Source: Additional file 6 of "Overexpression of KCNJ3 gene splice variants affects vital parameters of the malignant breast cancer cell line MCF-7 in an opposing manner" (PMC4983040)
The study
The authors make lines of the human breast cancer cell line MCF-7 that stably overexpress splice variants of KCNJ3, the gene for the potassium channel subunit GIRK1 (variants GIRK1a, GIRK1c, GIRK1d), fused to eYFP, and compare their behaviour in culture with wild-type and eYFP-only cells.

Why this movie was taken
It is an example from the motility assay, in which single cells are followed to measure velocities and motility coefficients. The cells here overexpress full-length GIRK1a; Additional file 5 is the eYFP-only control. Single panel, greyscale transmitted-light view on a cell observer microscope; no fluorescence is shown. The coloured dots and lines (red, blue, cyan, green, magenta) are not explained in the caption; they appear to mark five tracked cells and their paths. The assay lasted 72 h; 217 frames would fit one every 20 min, but the interval is not stated. No clock or scale bar is visible.

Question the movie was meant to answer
How fast and how far do individual GIRK1a-overexpressing cells move during the observation period?

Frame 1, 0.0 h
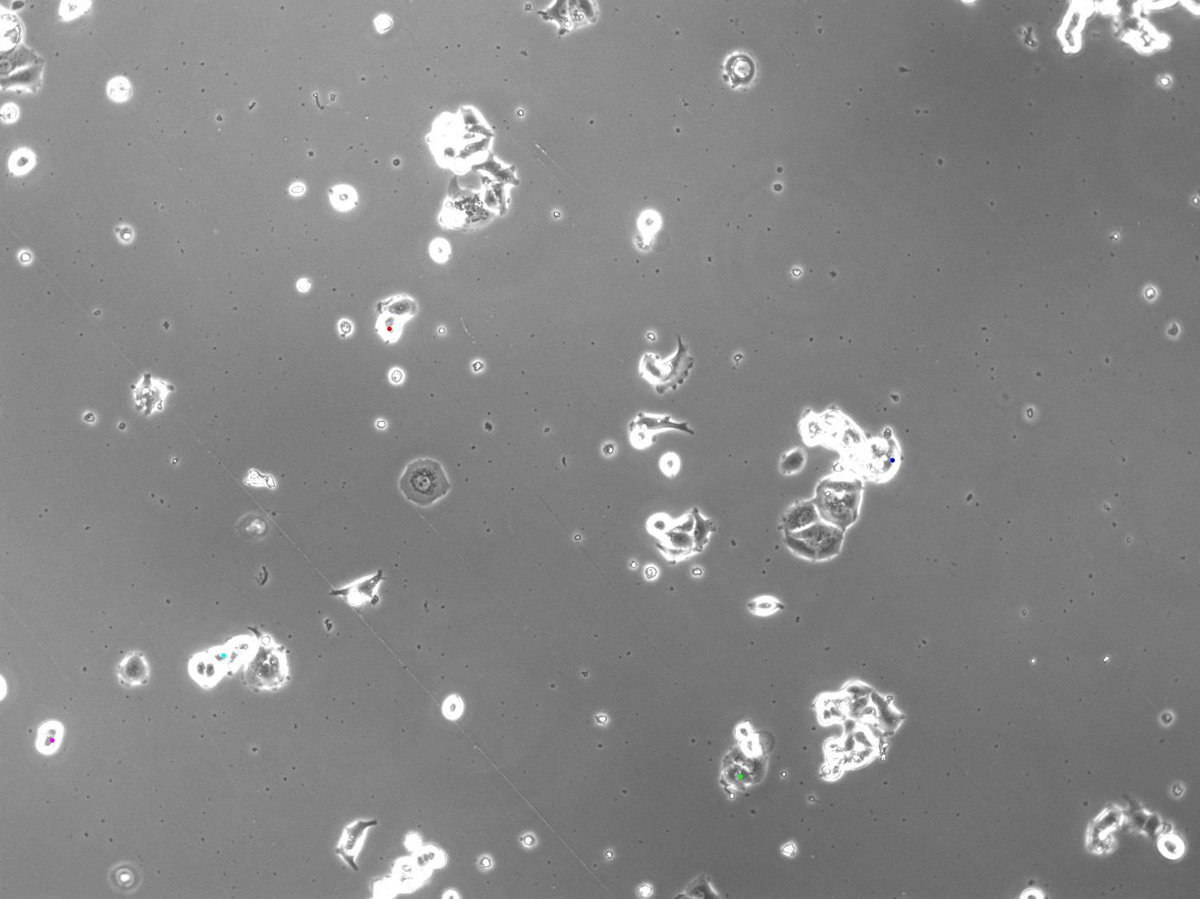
MCF-7 cells are luminal, epithelial-type breast cancer cells that normally hold together through E-cadherin junctions and migrate slowly. A cell moves by pushing out an actin-driven lamellipodium, gripping the substrate through integrins and retracting its rear. These cells overexpress GIRK1a, the full-length subunit of a potassium channel opened by Gβγ after G-protein-coupled receptor activation. In other systems GIRK1 needs a partner such as GIRK4 to form efficient surface channels. Potassium efflux through them could alter membrane potential, calcium entry, cell volume and adhesion, all of which bear on motility. Tracking five cells asks how fast and how far they travel.

The culture is sparse, with ample free substrate, and its cells differ in how well they have attached. Small islands already have epithelial contacts, seen as straight shared borders between flattened neighbours. A few lone cells are well spread, with a thin margin around a visible nucleus, while others taper into pointed ends, suggesting early polarity. Many are still round and phase-bright, so weakly attached, probably because they were recently plated, though some may be dividing or dying. Most tracked cells touch neighbours, so cohesion could restrain them. One frame shows neither movement nor channel activity.

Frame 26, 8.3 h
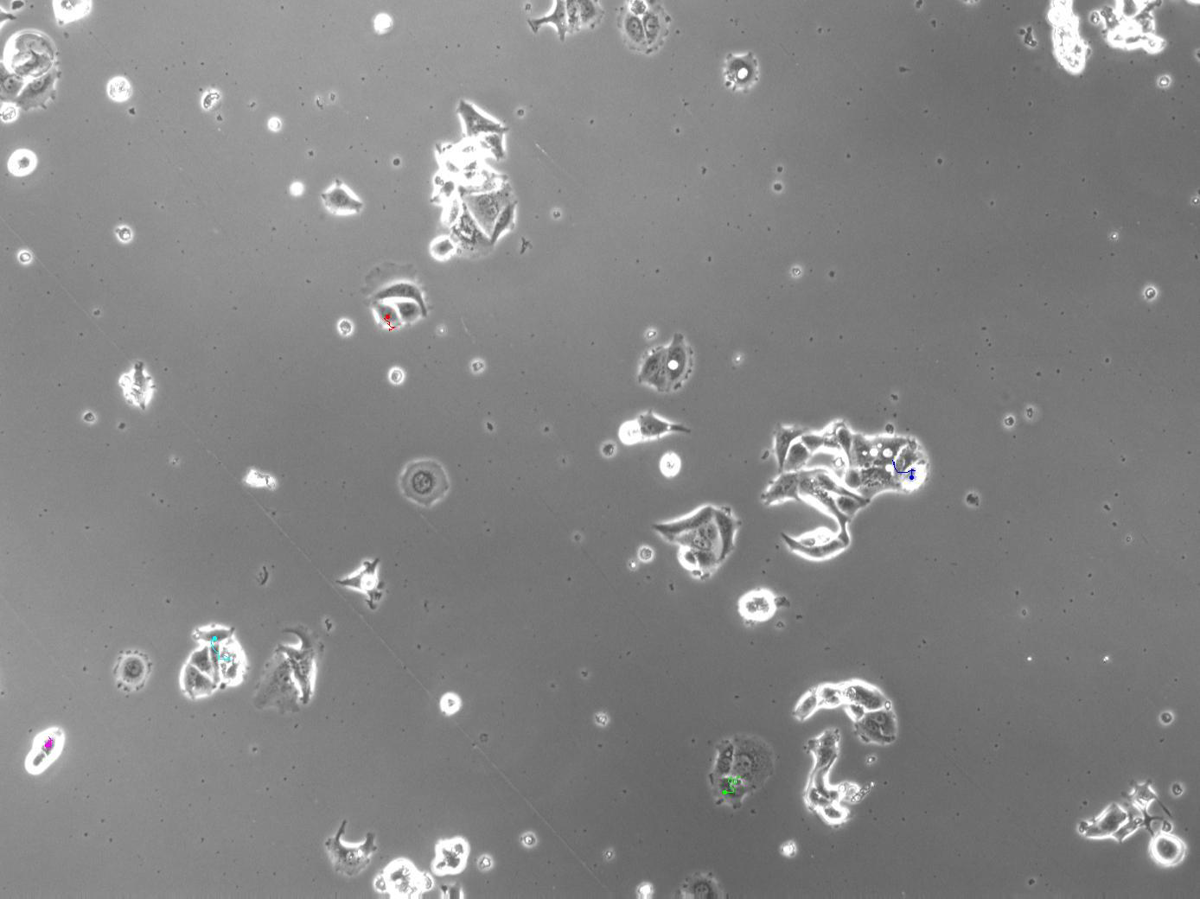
The cells are mainly spreading and rearranging within their islands, with little net travel. Several bright, piled-up clusters flatten into sheets with visible borders, and the rounded cells beside one tracked cell are gone by 2.7 h, leaving a broad, thin-edged pair. This fits integrin adhesion and actin protrusion after recent plating, although many isolated round cells still have not spread.

Cell-cell contacts are also being remodelled. One island splits by 2.7 h and its halves draw apart, while in the largest island a gap opens at about 6 h, widens within 20 minutes into a hole with concave edges, and breaks through the margin by 8.3 h. Actomyosin tension and crawling in different directions probably overcome E-cadherin adhesion locally.

The five tracked cells end within about one cell diameter of their starts; the one at the largest island's margin moves outward with its edge, mostly before 4 h. Cohesion cannot be the only restraint, since the isolated tracked cell and an untracked flat, unpolarised one also barely move. Without the control, GIRK1a's contribution remains unknown.

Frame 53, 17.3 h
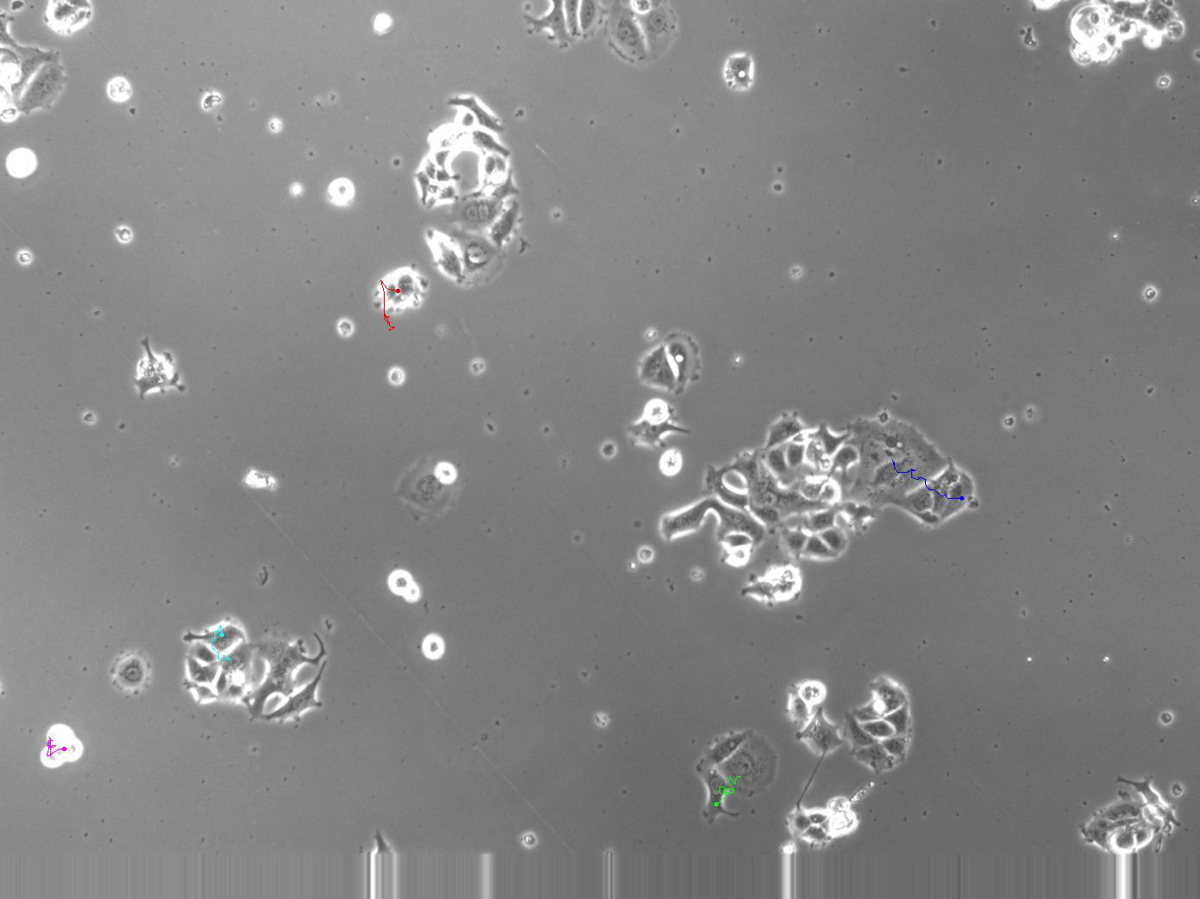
The islands are now fusing and spreading as cohesive sheets, while some individual cells round up. The gap in the largest island first becomes a full separation: its outer cells hang by a thin strand at 10 h and are free by 10.7 h. That fragment shows about four bordered cells by 13.7 h, more than appeared to leave, so division is likely. By 14.3 h a process from the island reaches it again, and the island has joined its neighbour. The lower-left island, which carries another tracked cell, also regains contact with the cells that had drawn away from it. Contact loss is therefore reversible, with new E-cadherin junctions probably forming where protruding margins meet.

The tracked cell at the largest island's margin keeps advancing steadily. It is now more than a cell diameter from its start, ahead of a broad, thin sheet, so part of its speed is probably collective. Another tracked cell shifts mainly after 14.3 h, as its group loses its flat margin and compacts; the other three stay near their starts.

The flat, unpolarised cell rounds by 12.7 h, then a pale spread body appears with a smaller round one. The spiky lone cell becomes a two-lobed body by 17.3 h. Both suggest mitosis, but chromosomes cannot be seen. A third cell stays round from 12.7 h, longer than normal mitosis, suggesting arrest or detachment. Not all roundness reflects recent plating.

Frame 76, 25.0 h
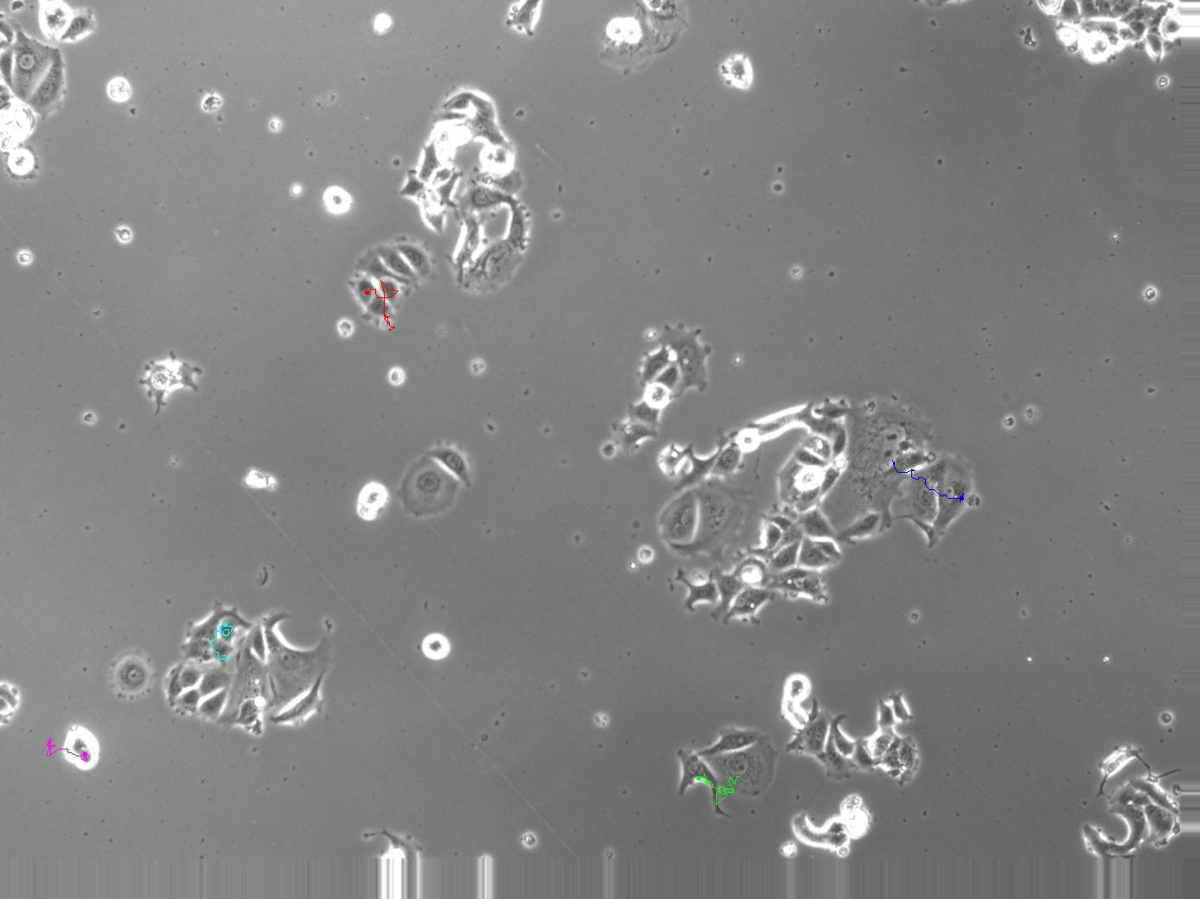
The largest island is loosening from within while its leading side stays put. It first absorbs the bright clump beside it, which flattens into the sheet by about 20 h. Gaps then open from about 21 h and merge, and by 25 h cells are stretched into a thin strand along one side of the hole. Contractile tension and divergent crawling are probably outpacing junction repair again. The tracked cell at its leading margin, which had been advancing steadily, now makes almost no net progress.

Elsewhere, spreading continues. Another tracked cell's compact clump flattens into a small bordered sheet, and that cell wanders without going far; the other three shift less than about a cell diameter.

The small round cell beside the flat one spreads by 18.7 h and keeps a straight shared border, which fits division, although the unequal sizes leave chance attachment possible. The two-lobed body keeps a large and a small lobe while it turns, drifts toward the flat pair from about 21 h and ends close beside it by 24.3 h. It puts out only short spikes at about 24.7 h. Lobes this unequal that stay round for over seven hours fit ordinary mitosis poorly, so it is probably loosely attached.

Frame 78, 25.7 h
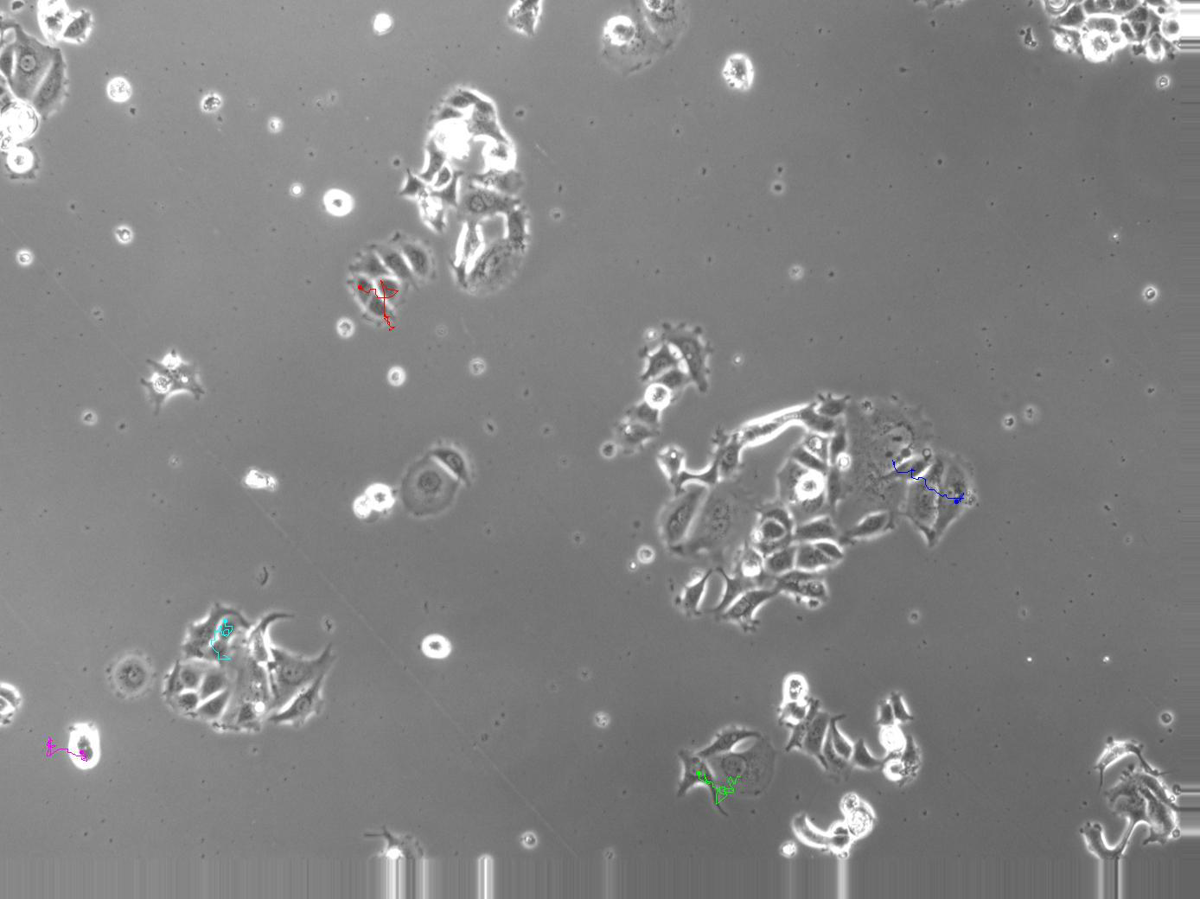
The islands are changing shape under tension while the five tracked cells make almost no net progress. In the largest island the hole stays open. A round cell on its bounding strand is drawn out along it, and at the opposite margin two neighbours narrow and draw apart, opening a gap with concave edges. In the sheet containing another tracked cell, a bright seam appears between stretched neighbours. These curved, taut margins suggest actomyosin contraction pulling between the remaining adhesions. The whole field shifts briefly at 25.3 h, which is not migration.

The bright round body beside the flat pair draws its two unequal lobes together into an oval at 25.0 h, and they stand apart again from 25.3 h. It had been two-lobed for hours, so this is not a new cytokinesis but more likely a loosely attached pair turning and pulling. A thin margin now shows under the smaller lobe, suggesting that attachment is beginning.

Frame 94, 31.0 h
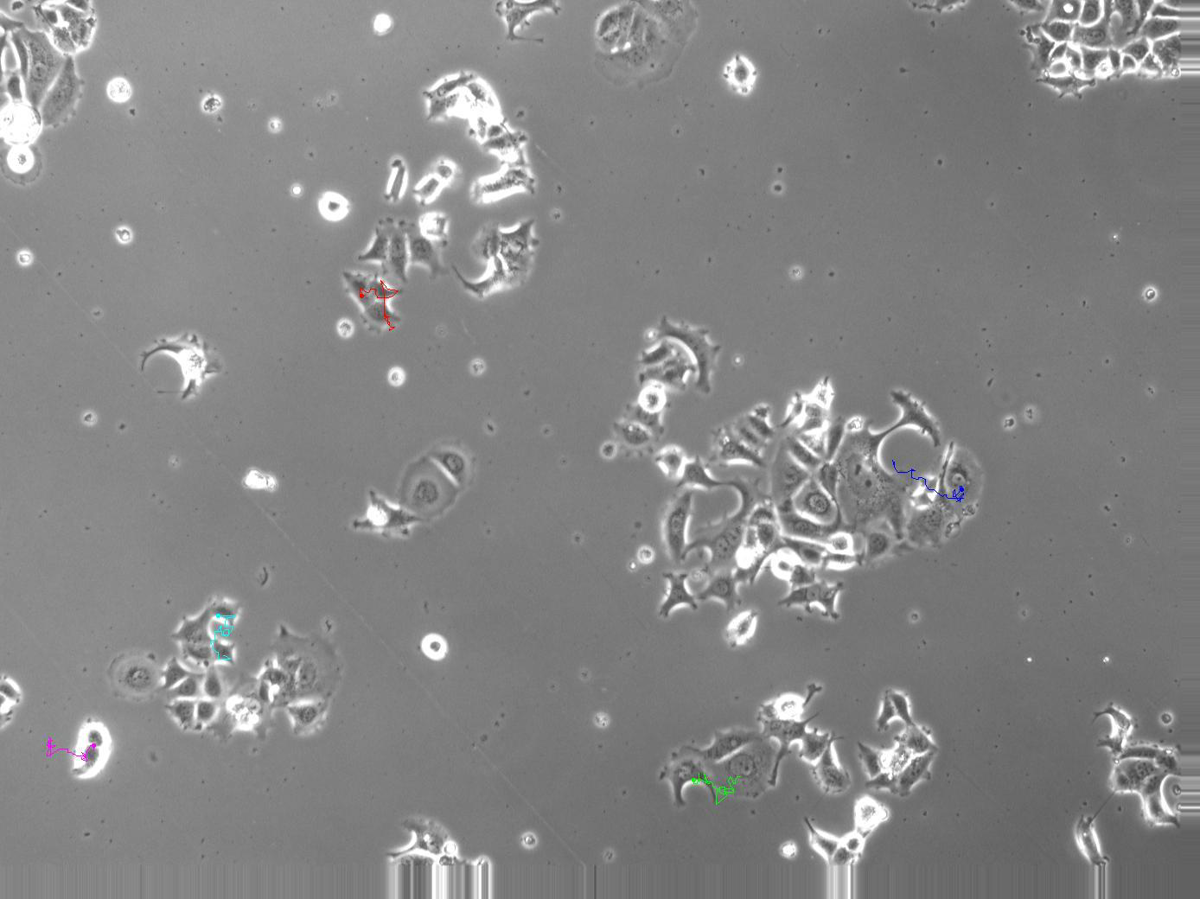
Tension within the islands is now breaking contacts faster than it carries cells anywhere. In the largest island, the strand bounding the hole thins, then gives way between 28.3 and 29.3 h, and its cells shorten into compact groups, as expected when contractile cells lose an anchor. New gaps with concave edges open elsewhere, including behind the leading side by 31 h. The island above opens along one side and splits in two after 30 h, and the sheet with the wandering tracked cell also separates. Actomyosin pulling on limited E-cadherin contacts probably drives this.

All five tracked cells stay near their earlier positions, so vigorous shape change yields little displacement.

The two-lobed body beside the flat pair flattens by 28.3 h into what looks like one spiky cell that contacts the pair, which weakens the division reading. A long-rounded cell in the largest island also respreads by 29.3 h with one visible nucleus, so its rounding was reversible.

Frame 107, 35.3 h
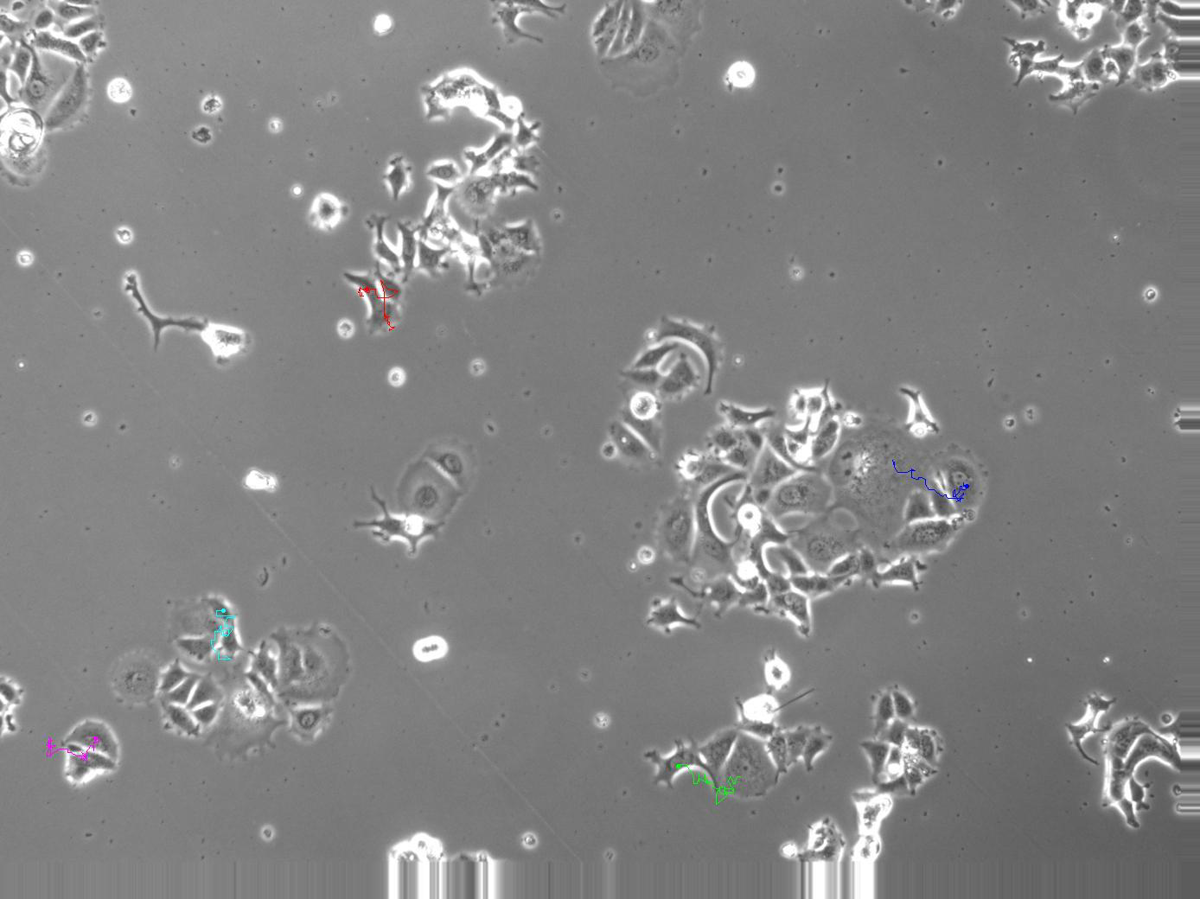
The islands are now resealing some of the gaps that tension opened, so contact loss is again reversible. In the largest island, the big flat cell spreads into the concave gap behind the leading side between about 31.7 and 34 h, and its thin, textured margin reaches the tracked cell's group. This fits actin-driven lamellipodia crawling over freed substrate, with contact probably halting them. The neighbour arching over that gap keeps only a thin thread to the sheet by about 31.7 h and shortens into a separate spiky cell. The split island above also reconnects, while the cobblestone sheet at the upper right loosens from compact, bordered cells into spiky ones.

One lone crescent-shaped cell retracts its arms, flattens by 33.3 h, then extends a long branched process by 35.3 h, showing rapid repolarisation away from other spread cells. It carries two small, round, phase-bright bodies, much smaller than whole rounded cells, which are probably cell fragments or adherent debris. A round isolated cell becomes two-lobed by about 33.3 h and stays so, suggesting but not proving division.

The tracked bright body flattens into a bordered group. All five tracked cells still make little net progress.

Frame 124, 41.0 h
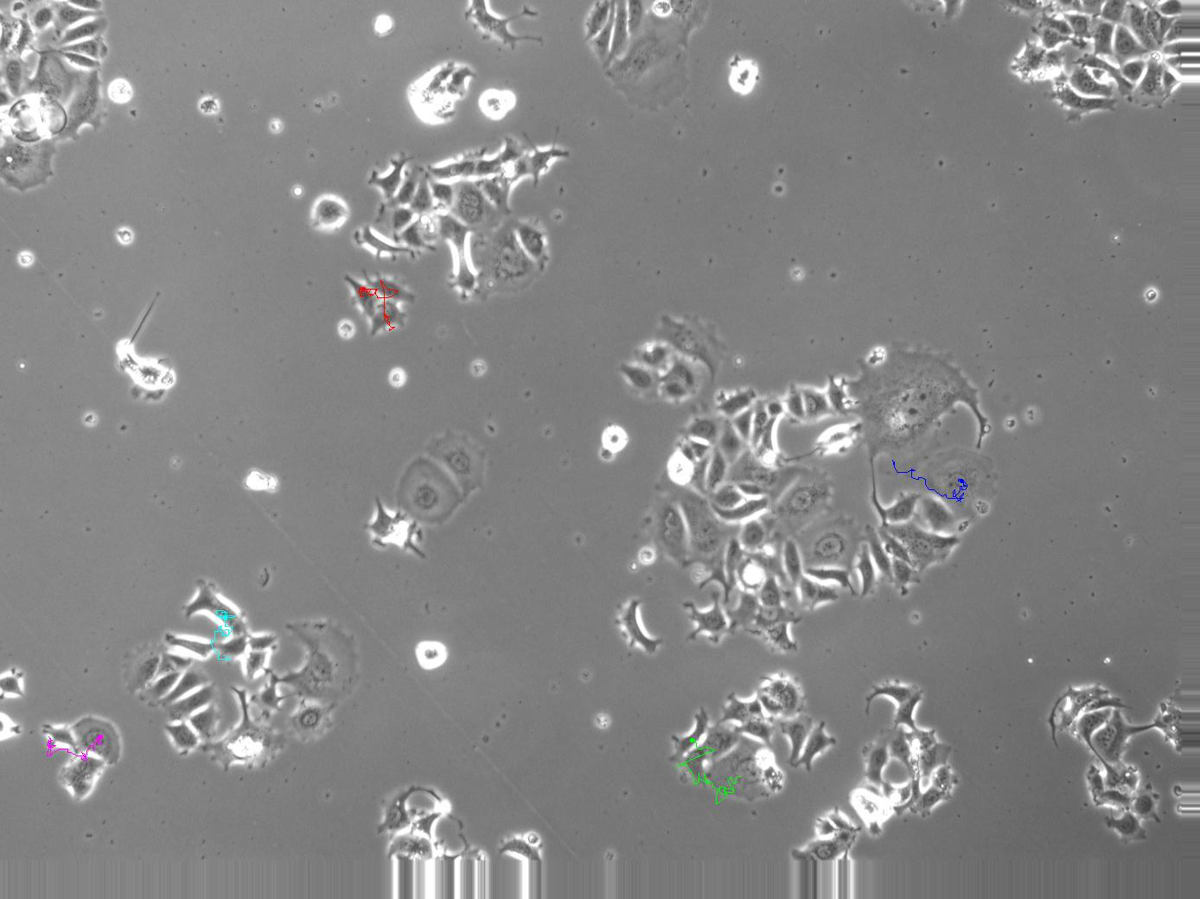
The largest flat cell has reversed course and is pulling out of the sheet, so the resealed gap reopens. From about 38 h it compacts beside the tracked cell and forms a concave edge. By 40 h its body has moved outward onto free substrate, trailing a long, thin tail that still reaches the tracked cell's group at 41 h. Broad protrusion with a narrow, unreleased rear suggests strong polarity with slow adhesion turnover. The tracked cell barely moves.

Contraction also moves the branched lone cell: its body shifts toward the process as that shortens, mostly by 38 h. It flattens into a disc by 39 h, and a straight, thin extension appears by 41 h. The island above sheds bright, rounded cells around 37 to 38 h, while the remainder flattens into a bordered sheet.

The tracked cell in the lower island apparently rounds at 37.3 to 38 h and respreads by 39 h, compatible with mitosis but unproven. The isolated two-lobed body draws into a compact round outline by about 40 h. Two tightly apposed daughters could look like this as well as one cell, so it does not settle whether it divided.

